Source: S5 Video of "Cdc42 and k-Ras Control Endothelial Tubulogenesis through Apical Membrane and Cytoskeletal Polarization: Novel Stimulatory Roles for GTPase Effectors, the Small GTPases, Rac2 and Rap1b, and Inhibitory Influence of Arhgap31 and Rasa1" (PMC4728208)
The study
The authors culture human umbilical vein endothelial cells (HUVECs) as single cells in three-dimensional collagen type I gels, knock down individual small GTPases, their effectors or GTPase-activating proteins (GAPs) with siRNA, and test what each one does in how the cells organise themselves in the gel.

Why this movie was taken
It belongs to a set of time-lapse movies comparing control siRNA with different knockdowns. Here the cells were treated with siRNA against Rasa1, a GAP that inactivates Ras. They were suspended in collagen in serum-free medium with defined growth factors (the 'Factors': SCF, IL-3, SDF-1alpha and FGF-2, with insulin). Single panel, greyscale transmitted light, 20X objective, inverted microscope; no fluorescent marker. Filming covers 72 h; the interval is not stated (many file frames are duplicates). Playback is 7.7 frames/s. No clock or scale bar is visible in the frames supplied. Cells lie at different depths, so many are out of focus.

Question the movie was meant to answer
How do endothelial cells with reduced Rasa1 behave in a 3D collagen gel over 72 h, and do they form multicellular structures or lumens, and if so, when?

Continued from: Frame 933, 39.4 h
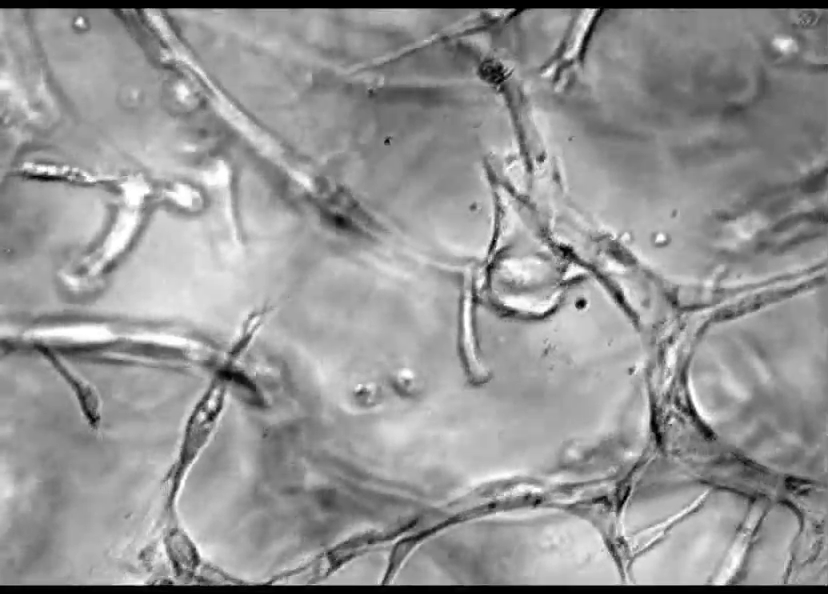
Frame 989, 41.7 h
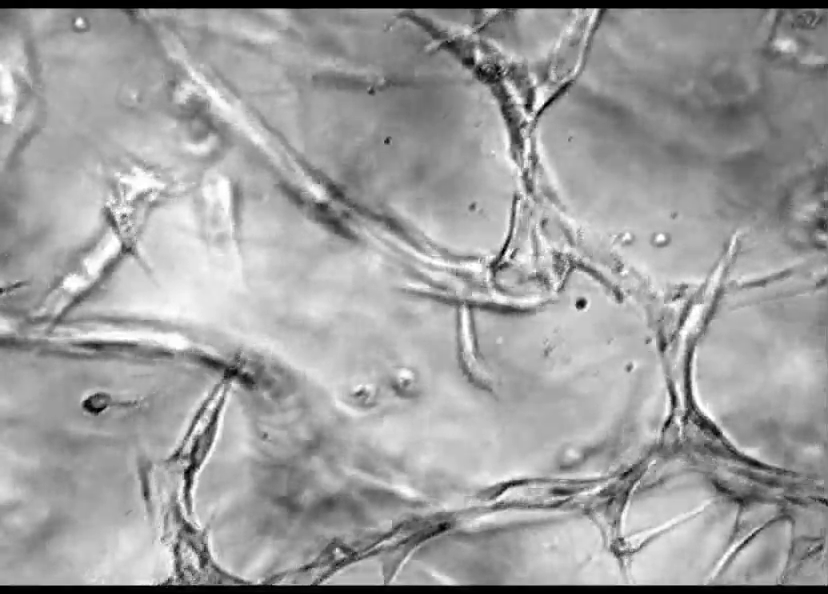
The endothelial cells are shifting the trunk's pull onto a new sprout, at the cost of its older arms. A short spike beside the junction lengthens quickly from 39.8 to 40.2 h and becomes continuous with one side of the trunk. The trunk narrows meanwhile, and by 41.4–41.7 h the arms to the hub and to the right look thin and patchy. Cell bodies probably polarised along the spike, drawing material from these arms, though some may have left focus. The trunk's earlier width was therefore transient, not stable lumen expansion.

Above, the stalk fuses with a neighbouring process at about 40.2–40.6 h, forming a fork. The hub's clear space shrinks, as expected for a gap between contracting strands, while the long cord thickens again near it, reversing its earlier thinning.

On the left, a dangling process retracts into a round cell by 40.6 h. The bottom-left process withdraws its tip to the chain, making real contact more plausible. Parallel walls in the lower strand remain a lumen candidate.

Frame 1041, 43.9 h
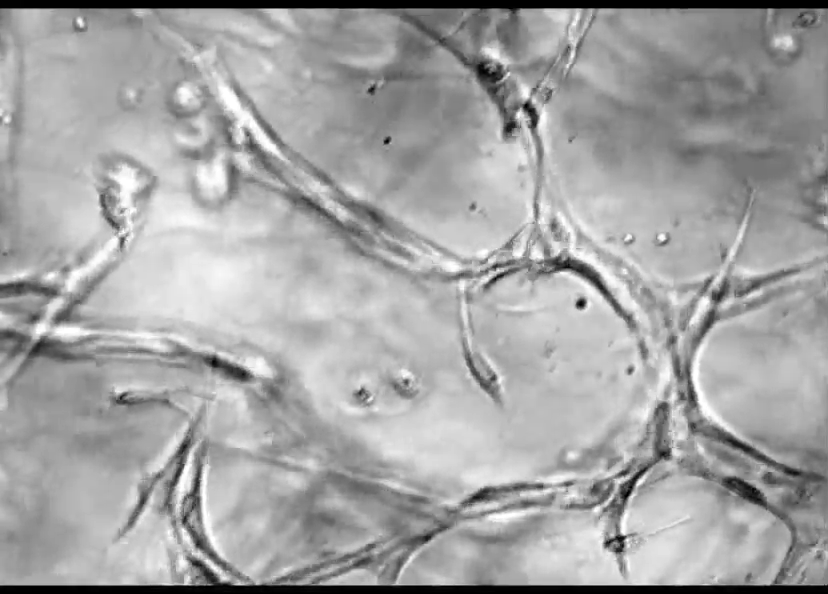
The endothelial cells are restoring the pull between their main assemblies, reversing the earlier loss of the hub and right-hand arms. The hub's lower strand draws upward until, by 42.8 h, its clear space has closed; a broad, smooth arch then runs from hub to trunk. As the arch thickens, the stalk above thins to a tether, so cell material probably moved down it, although a dark, blunt remnant stays near the granular body. The trunk widens too, and the sprout lengthens while its base merges with the right-hand arm.

In the lower left, the small round cell elongates at about 42.5 h and its process meets the bottom-left cell's tip by 43.2–43.9 h. That tip eases off the chain, as if it exchanged partners, and a side spike splits away. Below the trunk, a crossbar breaks by about 43.2 h, leaving a free spike. The left branch's lower arm extends past the chain, perhaps at another depth. Parallel walls persist in the chain and the long cord, but lumens remain unproven.

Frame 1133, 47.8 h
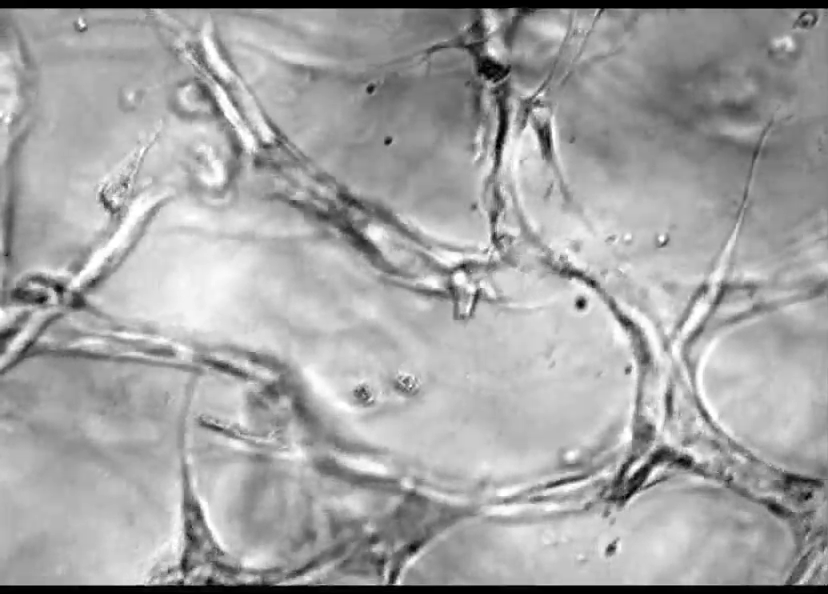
The endothelial cells are rerouting the hub's connection: they exchange the direct arch to the trunk for a route through the stalk above. The stalk splits into two diverging strands at 45.3–45.9 h, and by 46.5 h the arch has pulled away from the long cord's end. By 47.8 h the cord's end meets a thick column from above, while the trunk curves upward alongside it. New pull from above probably overloaded the arch's junctions. The granular body I called inert now lies in this column with fine processes beside it, so it may belong to a living cell.

The small cell recruited at about 38 h completes its entry into the cord. It stretches until 45.3 h, with a swollen, cell-body-like far end and a fine tip beyond it, then the tip lets go. The far end turns blunt and the whole cell shortens to a stub on the cord by 47.8 h, as expected if actomyosin pulls it toward its firmer, cell-cell attachment. Below, the lower-left chain extends into the lower strand, making a continuous cord by 47.2–47.8 h.

The trunk broadens around a pale core from 45.9 h, but strands cross inside it by 47.8 h, favouring overlapping cells over a single lumen. A dark-rimmed oval persists where the left branch meets the chain from about 46.5 h, possibly a loop.

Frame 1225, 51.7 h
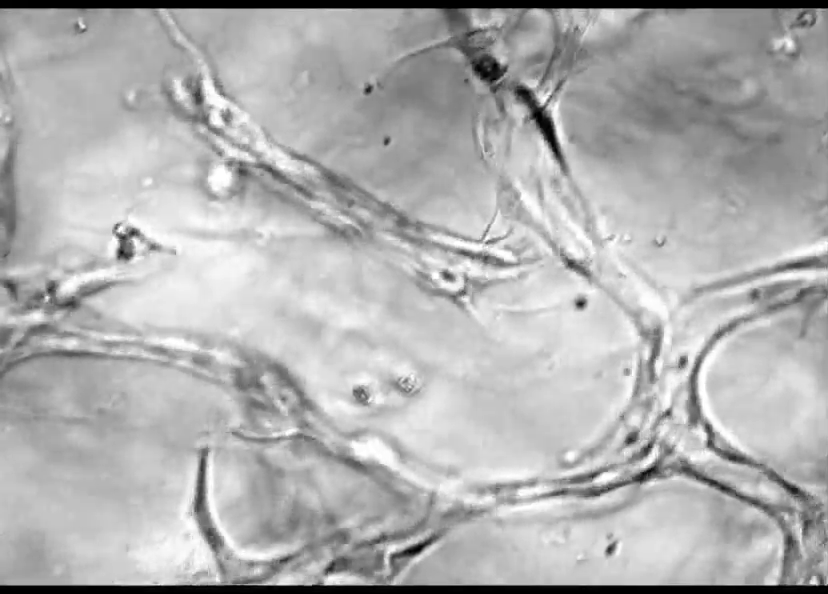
The endothelial cells are committing the trunk to the route from above, and the long cord is being dropped from it. At 48.5 h the column, cord and trunk meet at one knot; from 49.1 h the column splits, one strand thinning toward the cord while a second broadens toward the trunk. By 51.1–51.7 h this second route is a wide, smooth segment with two walls around a pale core, a new lumen candidate, though flattened cells could look alike. The cord keeps at most a hair-thin thread and fans into finger-like protrusions, as expected if lost tension frees its tip cells to probe the collagen, probably through Rac/Cdc42.

The trunk's sprout withdraws between 48.5 and 49.8 h as the right-hand arm sharpens, so its cell probably merged into that arm. The left branch's blunt arm also shortens, and its dark oval no longer stands out, failing the persistence test. The bottom-left process thickens and shortens, ending free by 51.7 h. The lower strand to the trunk endures, with parallel walls.

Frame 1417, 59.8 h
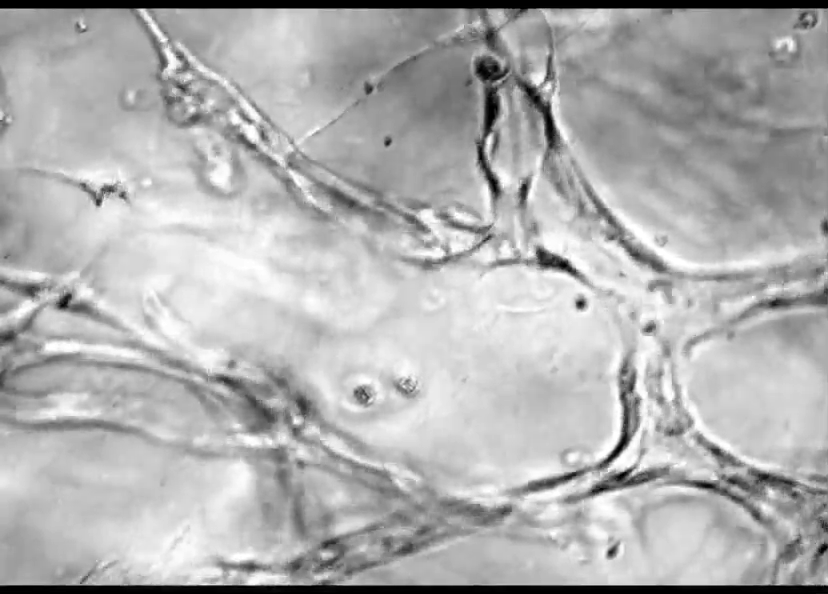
The endothelial cells are opening the trunk into the strongest lumen candidate yet. Its crossing strands clear, and by 55.8 h two thin, smooth walls enclose a pale space about two rounded-cell widths across, roughly four times the narrow link of 28 h, flaring into the right-hand arm. A small dark body moves through this space. It rises from the trunk to the corner of that arm by 53.2 h, travels back down about three cell widths by 58.3 h, and a body lies near the top again by 59.6 h. For much of the way it stays clear of both side walls. That fits debris or a dead cell loose in a shared cavity better than a body riding in a side wall, although the tube's roof or floor could still carry it. This weakens my earlier preference for overlapping cells. The space is not yet stable: by 59.8 h the walls have drawn closer and granular material fills the lower part, probably a cell spreading inward or the tube contracting.

The long cord was not dropped for good. A thin arch bridges it to the trunk at 53.1–54.4 h, breaks by 55.8 h, then contact re-forms from 57.1–58.5 h as its dangling process retracts. A beaded thread from above also reaches the cord. The bottom-left cell's free process swings flat by 54.4 h, aligning with the lower strand, probably under tension.

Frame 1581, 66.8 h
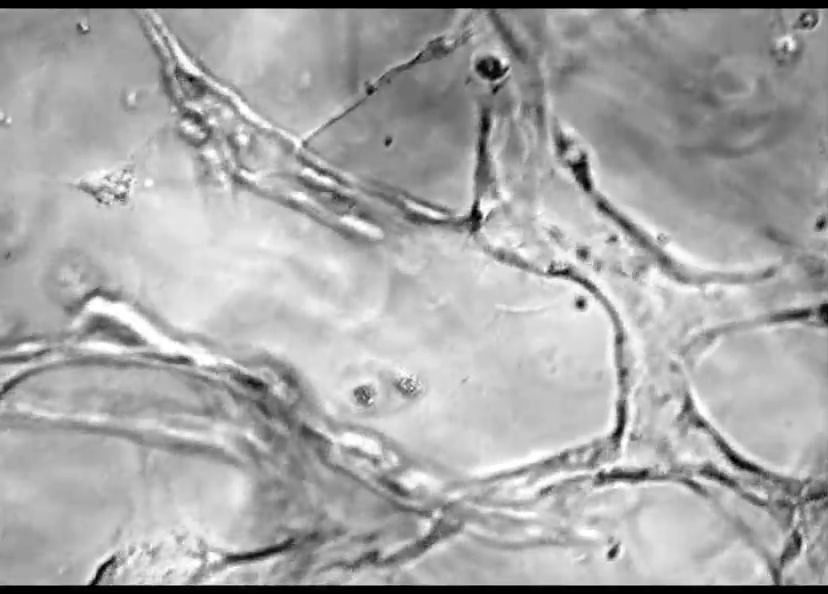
The endothelial cells are merging the trunk and its upper route into one broad, branched space, which strengthens the lumen case. The upper route's ladder of strands opens by 62.2 h into a wedge between a taut column and a smooth oblique wall. In the trunk below, thin strands still cross at 61.0–65.6 h, so wall cells probably kept spanning or sliding over the space. By 66.8 h most are gone, and the granular filling I reported has proved transient. Several small dark bodies lie inside, fitting loose debris in a cavity, while a bulge climbs the oblique wall from 63.3 h, probably a wall cell migrating. Transmitted light still cannot prove the space is sealed.

The long cord's contact tightens into a knot by 61.0–62.2 h and holds to 66.8 h, its longest recent attachment. The left branch lets go of the chain by 62.2 h; there the chain's own raised spike folds down into an arch by 65.6 h. The bottom-left cell spreads against the lower strand.

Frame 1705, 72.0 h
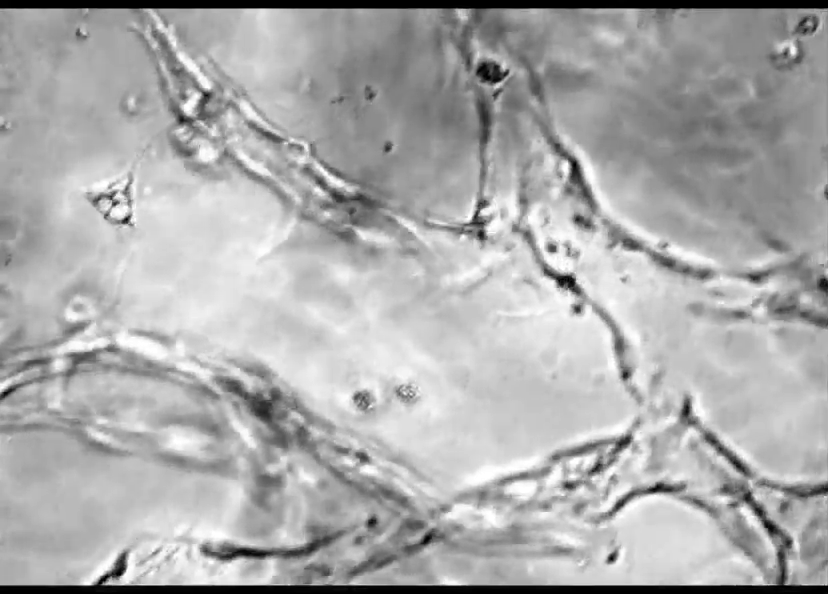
The endothelial cells are dismantling the lower trunk, so the broad space I thought was strengthening as a lumen has not stayed enclosed. It keeps two walls until about 68.5 h, then its right wall fades at the corner with the right-hand arm by 69.4 h, leaving two separated ends. The left wall thins at its foot by 70.3–71.1 h, and by 72.0 h only a narrow, faint neck reaches the lower node, while granular cell material gathers in the strand beside it. Wall cells probably contracted and slid apart as junctions yielded, though some wall may have thinned or left focus. In other work, MT1-MMP cuts matrix-free tunnels within which endothelial tubes later remodel without needing it (PMC9441561), so these cells may be shifting inside space already cleared.

The left wall also frees its upper end by 69.4 h, then rejoins the upper route by 72.0 h. The beaded thread detaches above and retracts into the long cord, whose knot still holds. The small triangular cell beside the cord keeps several clear, dark-rimmed compartments, probably vacuoles, first visible before this interval and larger by 72.0 h. It is not fully isolated: a thin thread ties it to the cord's end.

By 72 h these cells have built a multicellular network with tube-like segments, but no proven stable lumen. Control-siRNA cells in the same set also build wide two-walled segments and break links, so Rasa1's contribution stays open.

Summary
Endothelial cells build tubes by gripping collagen, extending processes, joining neighbours and opening shared spaces; in other work, integrin α2β1, Cdc42/Rac, MT1-MMP and vacuole fusion drive this (PMC9441561). Here, mostly single, round cells (0 h) sent out processes within about 3 h and joined into cords by about 6 h. The cells repeatedly broke and remade contacts, probably as actomyosin pull outweighed weak junctions, yet kept a few long tracks. The main assemblies linked by about 25 h, and a branched network spanned much of the field by 44 h. Early clear compartments mostly collapsed within hours. Tube-like segments, with two walls around a pale core, appeared from about 27 h at roughly half a rounded-cell width and lost that core by 36 h. From about 46 h the trunk broadened again, reaching about two cell widths by 55.8 h and still nearly that at 66–68 h. From 68.5 to 72 h the lower trunk's walls parted or thinned, while its upper part still flanked a broad space. The final network is more coalesced than at the start, but still remodelling.

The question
The movie answers this partly. It clearly shows that cells treated with Rasa1 siRNA survive, invade collagen and form multicellular structures: cords by about 6 h, linked assemblies by 25 h (see 18.3 and 29.9 h) and a branched network by 44 h. Lumen formation is likely but unproven. The best candidates are the two-walled link at 27.4–29.9 h and the wide trunk at about 55–68 h; the 72 h frame shows its lower part coming apart. Transmitted light at one focus cannot show that a space is sealed. Two control-siRNA movies of the same set follow a similar course: cords by about 9 h, branched links by about 21–30 h, wide two-walled segments by about 42–57 h, and links that also break. Reduced Rasa1 therefore does not block assembly here. With single fields of different cell density and no measure of knockdown in view, I cannot say whether it speeds, enlarges or destabilises tubes.

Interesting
1. A small dark body moved about three cell widths down the trunk's pale space between 53.2 and 58.3 h, much of the way clear of both side walls; one lay near the top again by 59.6 h. Loose debris in a connected cavity fits best, though a roof or floor cell could carry it (moderate confidence). A control tube also holds dark bodies late. Confocal imaging with a membrane label and tracer microinjection would test this.

2. The trunk's walls fail late, between 68.5 and 72 h. Junctions may yield to contraction, or walls may leave focus (low confidence on cause). Control networks also lose links late, so Rasa1 loss need not be the reason. One Rasa1-linked possibility is that, in mouse embryos, RASA1-deficient endothelial cells fail to export collagen IV and die (PMC8876457). Compare controls in z-stacks with VE-cadherin, collagen IV and caspase labels; add low-dose ROCK or MEK inhibitor from about 60 h.

3. A small triangular cell, tied to the long cord by a thin thread, shows several dark-rimmed compartments from about 65.9 h, still present at 72 h. They are probably vacuoles. Lone cells in a control movie also hold large clear compartments at about 57 h, so vacuole formation may need neither close neighbours nor Rasa1 loss; whether they are pre-lumenal or signs of stress is open. Test with fluid-phase dextran uptake, a viability dye and longer filming, counting vacuolated lone cells against control.

